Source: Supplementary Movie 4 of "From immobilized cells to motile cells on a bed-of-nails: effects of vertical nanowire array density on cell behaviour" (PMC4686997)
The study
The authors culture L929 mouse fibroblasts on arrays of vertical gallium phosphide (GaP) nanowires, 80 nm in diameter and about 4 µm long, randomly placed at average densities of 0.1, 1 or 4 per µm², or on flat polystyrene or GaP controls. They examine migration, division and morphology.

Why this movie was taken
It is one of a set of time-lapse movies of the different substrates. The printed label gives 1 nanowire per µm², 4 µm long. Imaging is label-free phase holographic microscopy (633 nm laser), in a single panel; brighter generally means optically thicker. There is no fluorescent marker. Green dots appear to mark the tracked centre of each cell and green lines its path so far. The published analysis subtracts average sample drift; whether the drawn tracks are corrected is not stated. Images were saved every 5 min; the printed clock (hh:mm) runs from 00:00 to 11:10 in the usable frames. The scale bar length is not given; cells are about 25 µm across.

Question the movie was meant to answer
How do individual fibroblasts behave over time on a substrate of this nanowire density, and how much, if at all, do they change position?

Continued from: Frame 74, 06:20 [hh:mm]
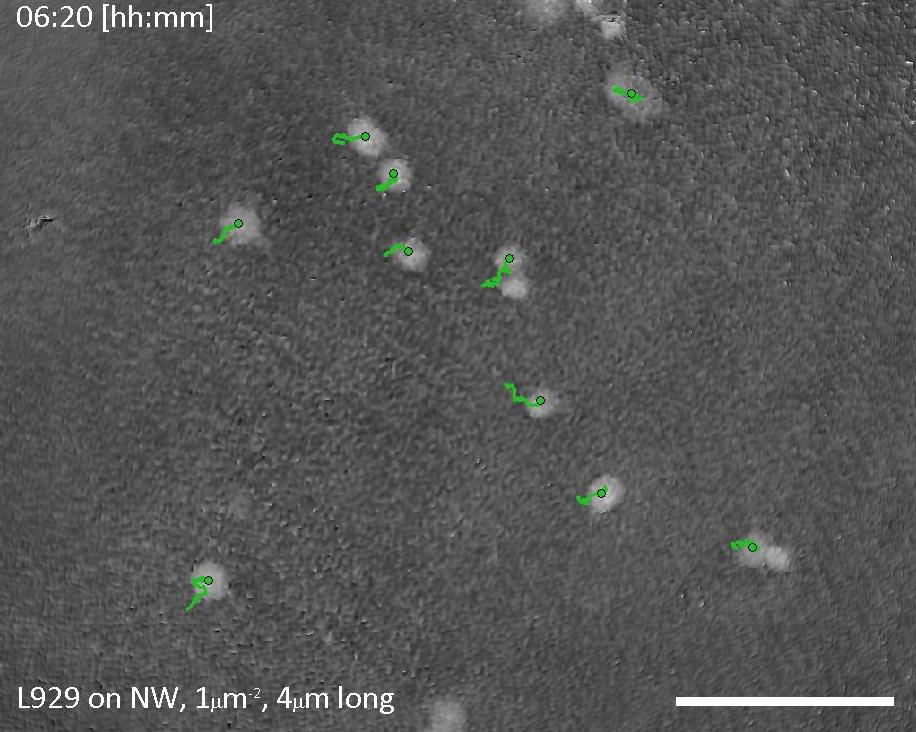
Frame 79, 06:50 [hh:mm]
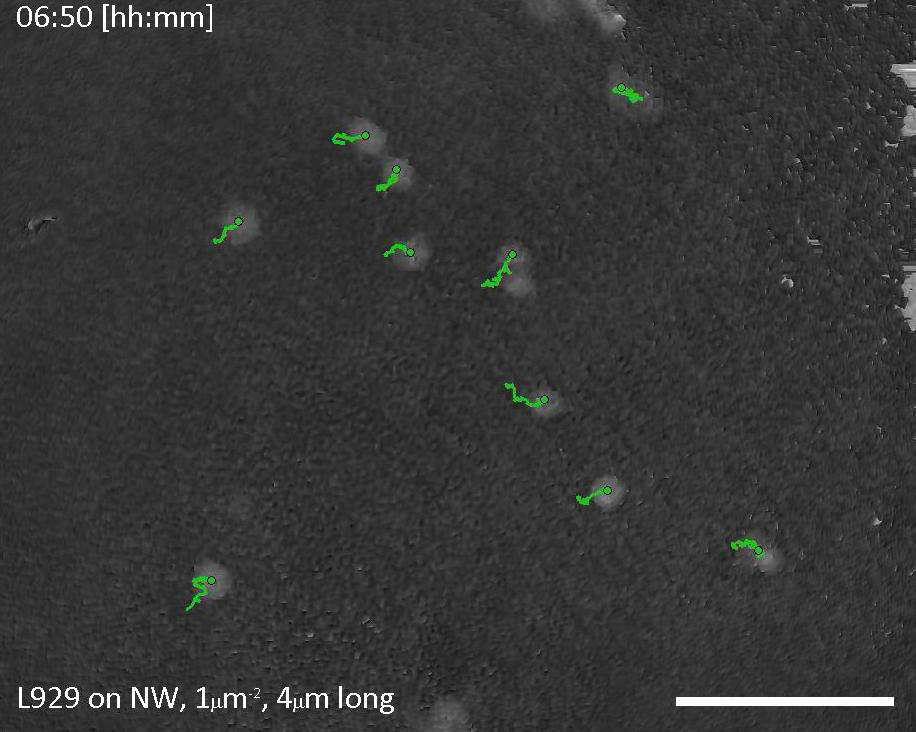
The two presumed divisions are diverging. The pair right of the central group still looks like two daughters: both bodies remain distinct, similar in size and touching, 75 minutes after they appeared, and neither has respread. The lower-right cell's unequal lobes instead draw together, mostly by 06:30, and by 06:50 form one compact, lopsided body. Its furrow may be regressing, or daughters may be pressing together or overlapping; a retracting bleb is also possible. My 06:20 call of division there is therefore weaker, and fusion cannot be claimed because the boundary is not resolved.

The upper-right cell stays broad, oval and undivided. Its tracked point jumps about 6 µm left by 06:35, but its body barely moves, so this is probably uncertainty in finding the centre of a wide, faint cell. The other cells stay rounded, with shifts of about 4 µm or less, and none grows a lamella. All dim with the background, so they need not be thinning.

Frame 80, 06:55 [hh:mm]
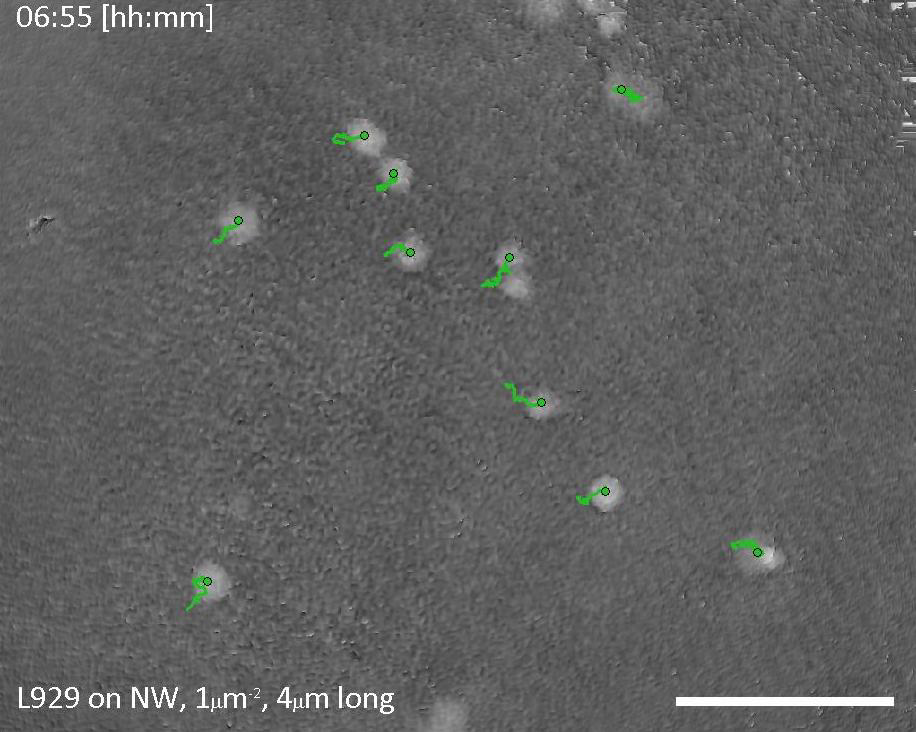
The fibroblasts neither crawl nor spread over these five minutes. No tracked centre moves more than about 3 µm, and most of those that shift go slightly left and down, whether the cell is single or a presumed daughter. Separated cells without fronts are unlikely to pull in step, so a small sample shift is the likelier cause, although three cells of the upper group's left and middle barely move and centre-finding error adds to the spread.

The pair right of the central group remains two rounded, touching bodies, so neither presumed daughter has respread. The lower-right cell stays a single lopsided outline, with its thick part on the right and a broader, fainter part on the left. That uneven thickness fits a daughter partly overlapping its sister, or one cell with its contents bunched to one side, so the regressed furrow suspected at 06:50 remains unproven. The upper-right cell is still broad and faint beside its neighbours. All cells brighten with the background, so they need not have thickened.

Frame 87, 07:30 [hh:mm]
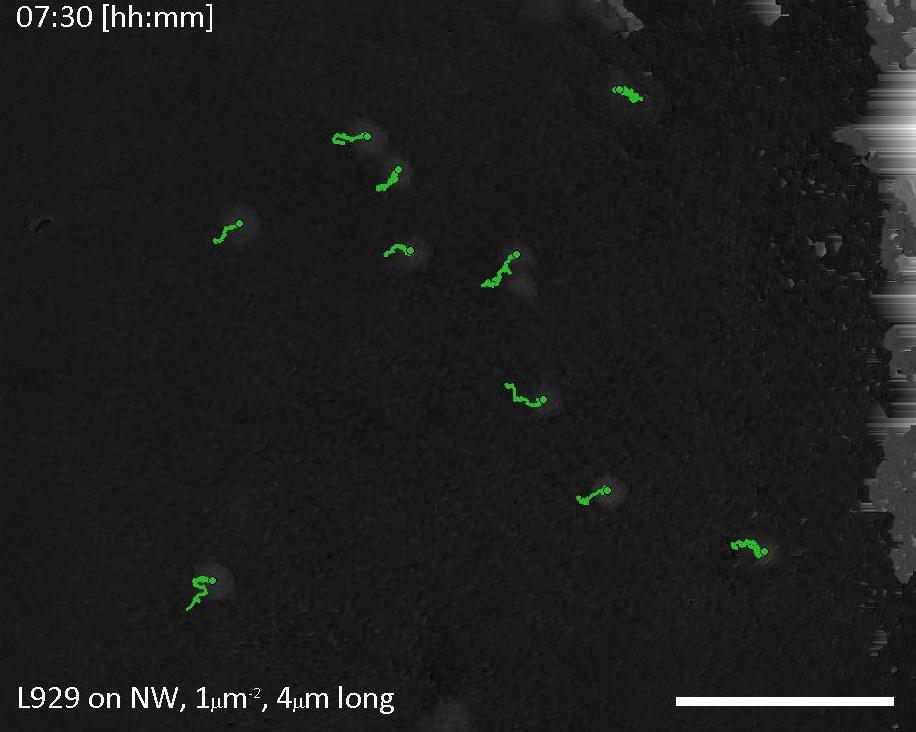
The fibroblasts are still neither crawling nor respreading. Over these 35 minutes most tracked centres edge rightward, by at most about 5 µm, and the untracked cell at the bottom edge shifts similarly, so drift probably contributes again. The sudden fading of every cell at 07:30 accompanies a failure of the phase background and does not report thinning or death.

The pair right of the central group moves together and remains two touching bodies nearly two hours after they appeared. That persistence supports division, while the lack of respreading suggests the presumed daughters gain too little adhesion or cortical relaxation to flatten here.

Through 07:25, the lower-right cell's thick part swings a few micrometres downward beside its broader, fainter part. This is slight internal rearrangement or a rounded daughter pivoting against a flatter one, and its regressed furrow remains unproven. The upper-right cell's tracked point flips back and forth by about 8 µm over an almost still body, confirming centre-finding error.

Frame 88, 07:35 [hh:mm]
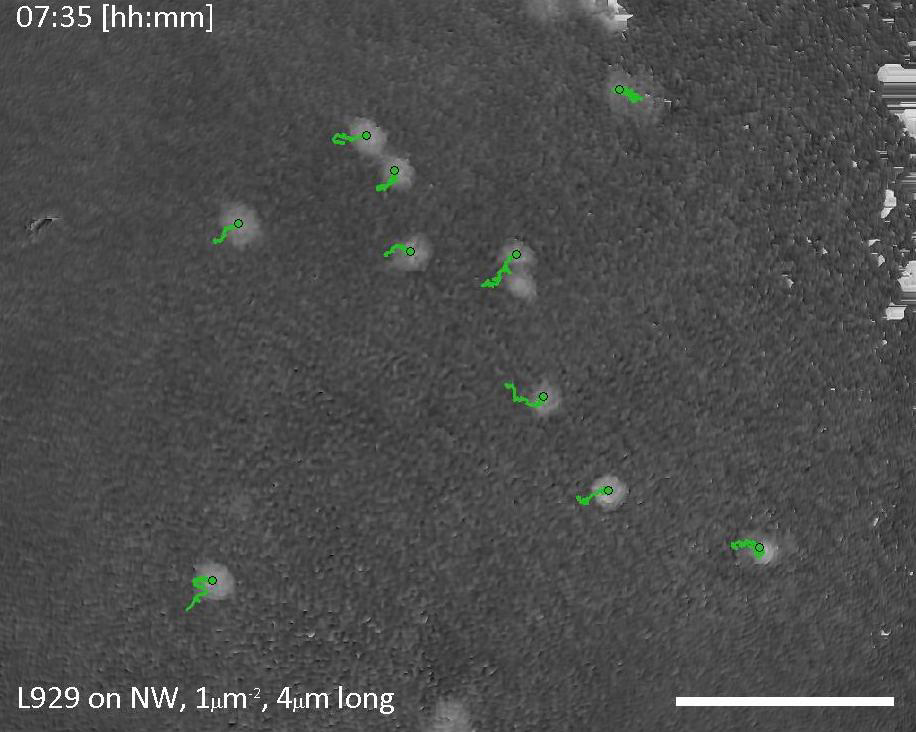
The fibroblasts do not visibly crawl, spread or divide over these five minutes. Every cell that faded at 07:30 is back in place with its earlier outline as the phase background recovers, so the fading was not detachment, death or thinning.

Seven of the ten tracked centres move by less than about 1 µm, so there is no common drift in this step. The lower-right cell's centre steps about 3–4 µm up and left, and two others by about 2 µm. These steps follow a frame in which the cell edges were barely visible, so they are probably corrections in centre-finding, although a small shift of the lower-right cell's thick part is possible.

The pair right of the central group remains two rounded, touching bodies, and the upper-right cell stays broad and faint. Neither presumed daughter has respread, which still fits limited adhesion or persistent cortical tension on the wires, but the movie does not distinguish them.

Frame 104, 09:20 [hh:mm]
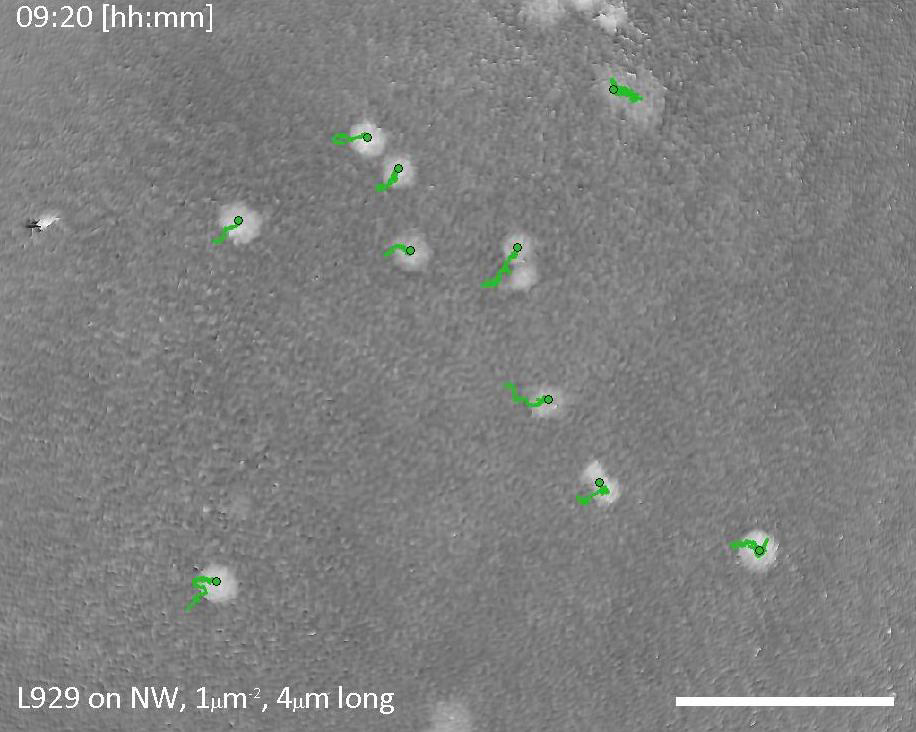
Another fibroblast, between the mid-field and lower-right cells, has probably entered cytokinesis. It stays a single body through 09:00, when it looks slightly more compact, then has two touching lobes with a waist by 09:20. An actomyosin furrow could produce this within 20 minutes, but the upper lobe is smaller, so unequal cleavage or a large bleb is also possible. The track's shift of about 7 µm follows this change of shape, so it is not crawling.

The lower-right cell instead completes its merging: its thick and faint parts even out by about 09:00, leaving one compact, nearly circular body. This strengthens the case for a regressed furrow or a retracted bleb, though overlapping daughters remain possible.

The pair right of the central group moves upward together, each body by at least about 4 µm, without drawing closer. The other cells do not share this step, so it is not simple drift; contact between the sisters and local contraction could move them as a unit without a spreading front. The upper-right cell stays broad and faint. The remaining cells shift by about 3 µm or less, and none crawls.

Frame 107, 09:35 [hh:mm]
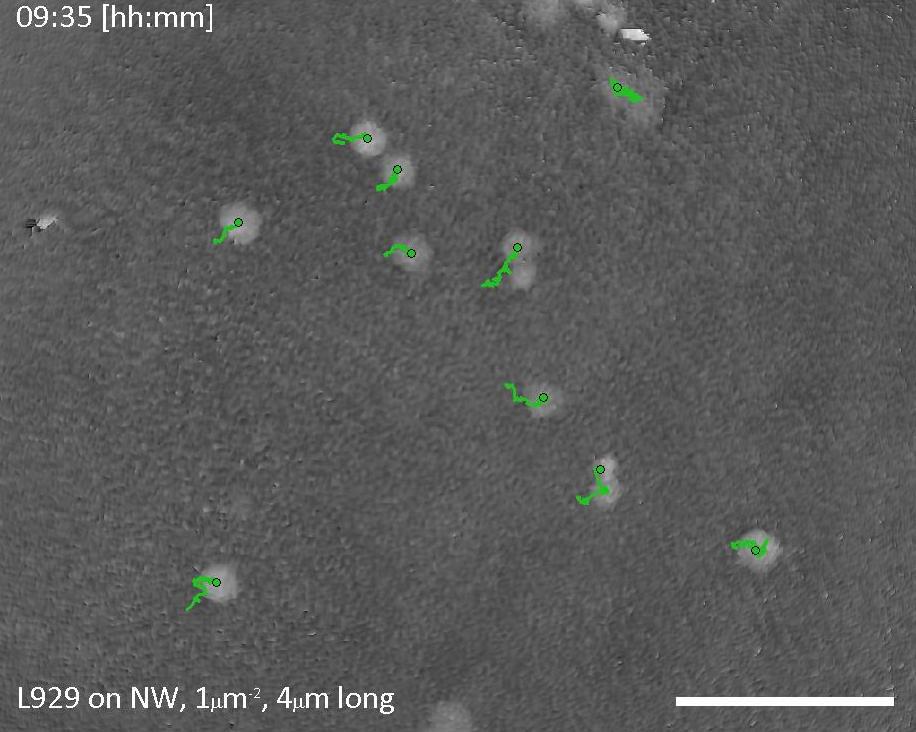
The dividing candidate between the mid-field and lower-right cells keeps its two lobes and waist for at least 15 minutes, so a brief bleb, which usually retracts within minutes, is now less likely. Its smaller upper lobe swings about 5 µm to the right between 09:25 and 09:30, while the lower lobe stays put. Such a pivot fits a newly formed daughter still linked by contact or a narrow bridge, with little adhesion to hold it on the wires. Unequal cleavage or a large persistent bleb remains possible, because completed separation is not resolved. The roughly 8 µm jump of the tracked point takes it from the waist toward the upper lobe, so it is not migration.

The pair right of the central group remains rounded and touching four hours after it appeared, its presumed daughters still not respread. The other cells shift by about 3 µm or less, without fronts, and their dimming follows the background.

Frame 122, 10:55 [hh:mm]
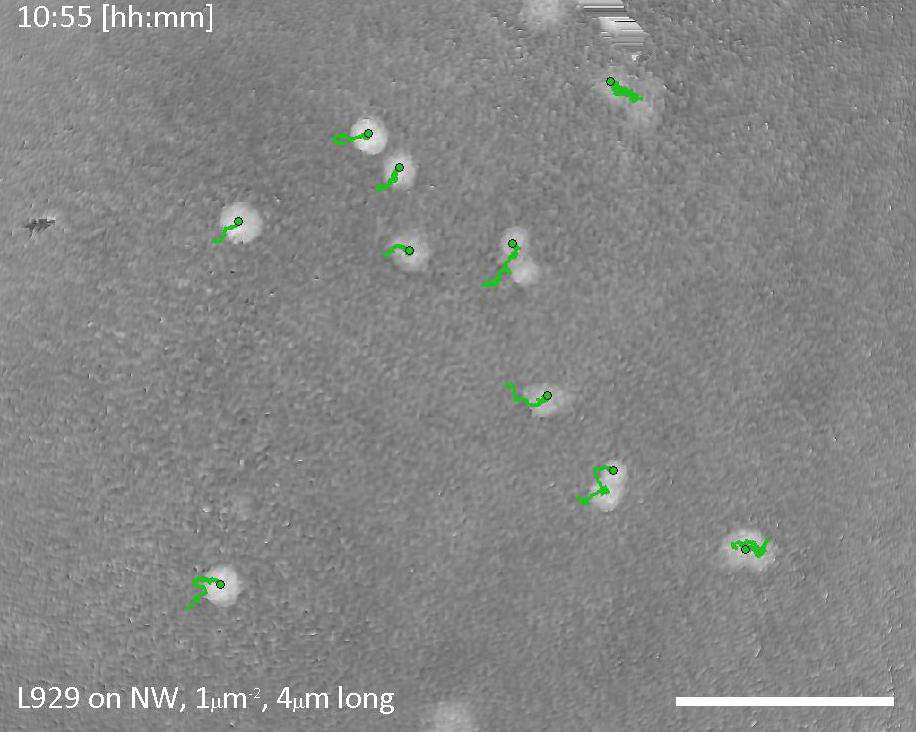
The lower-right fibroblast changes shape while staying in place. From about 10:00 its nearly circular body becomes irregular, and by 10:55 it is a broader oval with a thick middle and fainter margins, its centre about 6 µm further left. Local spreading, blebbing or rearrangement of overlapping daughters could do this, so its compact form at 09:20 was not a stable endpoint and does not strengthen the case for a regressed furrow. The mid-field cell also looks slightly elongated, but neither has a clear lamella.

The later dividing candidate stays two-lobed for over 95 minutes, making a bleb still less likely. Its upper lobe swings slightly further right by 10:00, then the lobes sit closer together with a shallower waist, probably from contact tension or incomplete separation. The older pair pivots by a few micrometres, still rounded and touching.

Most other cells shift by about 3 µm or less. The upper-right track again jumps over a nearly still, faint body. The fibroblasts thus remodel locally without directed crawling.

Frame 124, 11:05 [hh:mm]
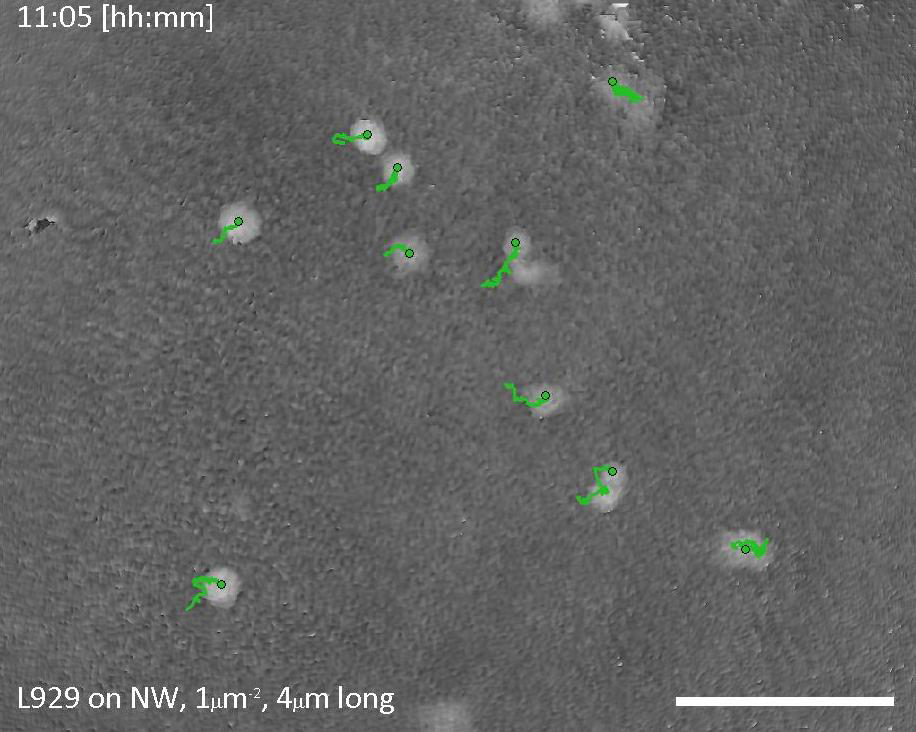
The lower presumed daughter in the pair right of the central group abruptly changes shape, more than five hours after the two bodies appeared. At 10:55 it is compact and thick. By 11:00 it has a broad, fainter extension to one side, roughly at right angles to the line joining it to its sister, lengthening it by roughly 10 µm, and the extension is still there at 11:05. The thick part stays about as dense as the sister, so the body has gained a thin margin without collapsing into it. Actin-driven spreading after a delay could do this, but 10 µm within five minutes is fast for a fibroblast lamella, so a large bleb is at least as plausible. Swelling of a failing cell also remains possible, though unchanged density gives sudden leakage little support.

Its sister stays round, shifting only about 2 µm, so the trigger is probably local to one body. That independence strengthens the case for two separate cells.

The later dividing candidate remains two-lobed, and the lower-right cell stays a broad oval. The other tracked centres shift by about 2 µm or less, without crawling.

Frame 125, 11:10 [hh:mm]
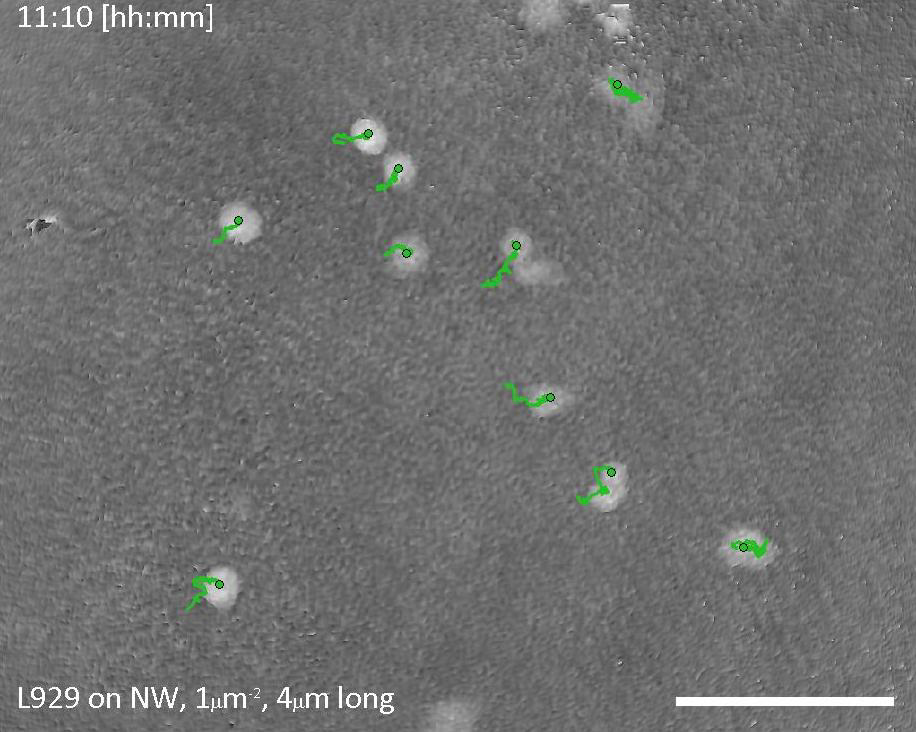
The lower presumed daughter keeps its broad, faint extension for at least ten minutes, with little further growth at the tip. It does not retract quickly, as a small bleb often would. Its thick part now evens out toward the extension, shifting the body's centre by about 3 µm and lowering its contrast beside its sister. This could be early spreading of contents into a protrusion, but a large persistent bleb filling with cytoplasm or swelling in a failing cell would look similar. The sister stays round and shifts only about 2 µm.

The mid-field cell's centre steps about 3 µm right as its faint margin on that side looks slightly wider. This may be weak local protrusion, but one step is close to centre-finding error. The later dividing candidate stays two-lobed, and the lower-right cell a broad oval.

After more than 11 hours, the tracks end roughly 0.2 to 1.8 starting cell diameters from where they began, and much of that distance reflects drift or shape change. The fibroblasts thus remodel and probably divide, but do not migrate persistently. Whether wires pin them or limit spreading remains unresolved.

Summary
L929 fibroblasts normally crawl by coupling actin protrusion to adhesion and contraction. On this nanowire bed the tracked cells start compact and round, and none builds a clear front or tail over 11 h 10 min. Much of their travel comes before 03:25 as a rightward shift shared with an untracked cell and with debris that cannot move by itself, so it is mainly drift. The cells also widen modestly by then.

Later change is mostly local. The upper-right cell forms two lobes by 04:35, loses them by 05:10 and flattens: by 06:55 its outline covers nearly twice the area it had before, and it is much fainter. Two untracked cells at the field's edges also become broad and faint, so rounding is not universal here. The cell right of the central group probably divides between 05:20 and 05:35; both bodies stay rounded and touching until one extends abruptly at 11:00. The lower-right cell becomes two-lobed by 06:20, a single outline by 06:50 and a broad oval by 10:55. Another cell becomes two-lobed by 09:20 and stays so. Weak adhesion, wire-held membrane or high cortical tension could explain this behaviour.

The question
The movie answers partly. Individual fibroblasts hardly migrate at this density: they shift and change shape, and at least one probably divides. Comparing 00:00, 03:25 and 11:10, net track displacement ranges from about 0.2 to 1.8 starting cell diameters. The longest track includes the presumed division; after allowing for shared drift, single cells moved about one diameter or less. Frames 06:20, 09:20 and 11:10 show division candidates and local remodelling. In the companion movies, most cells on flat polystyrene also stay compact for about four hours, but several are spread or elongated by ten; at 0.1 wires per µm² many are spreading within about two hours. Early rounding is thus not specific to this substrate, whereas its persistence may be. The movie alone cannot assign the immobility to the wires, because it contains no flat control, adhesion marker or viability marker.

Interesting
1. Two cells (upper-right, 04:35–05:10; lower-right, 06:10–06:50) form lobes that merge again. The upper-right cell then flattens as one large body, which resembles aborted division reported for L929 cells on GaP wires at this density, more often on longer wires than on ones of about this length [PMC4282547]. Blebs, or daughters respreading in contact, would look similar. Confidence is moderate for the upper-right cell and low for the other. Live nuclear and membrane labels would decide, with flat controls to show whether wires matter.

2. The presumed daughters right of the central group stay rounded for over five hours, then only the lower one extends, by about 10 µm within five minutes and sideways to its sister. This could be delayed spreading, a large bleb or a failing cell. I am confident of the asymmetry, not its cause. Actin and paxillin reporters with a membrane-integrity dye would separate these.

3. Most cells widen by roughly a quarter between 00:00 and 03:25 while staying round, more than most cells on the companion polystyrene over about the same time. They may settle among the wires, spread weakly or swell; phase-background changes make the size uncertain. Confidence is low to moderate. Confocal membrane imaging with volume measurement, plus electron microscopy of wire contacts, would test this.

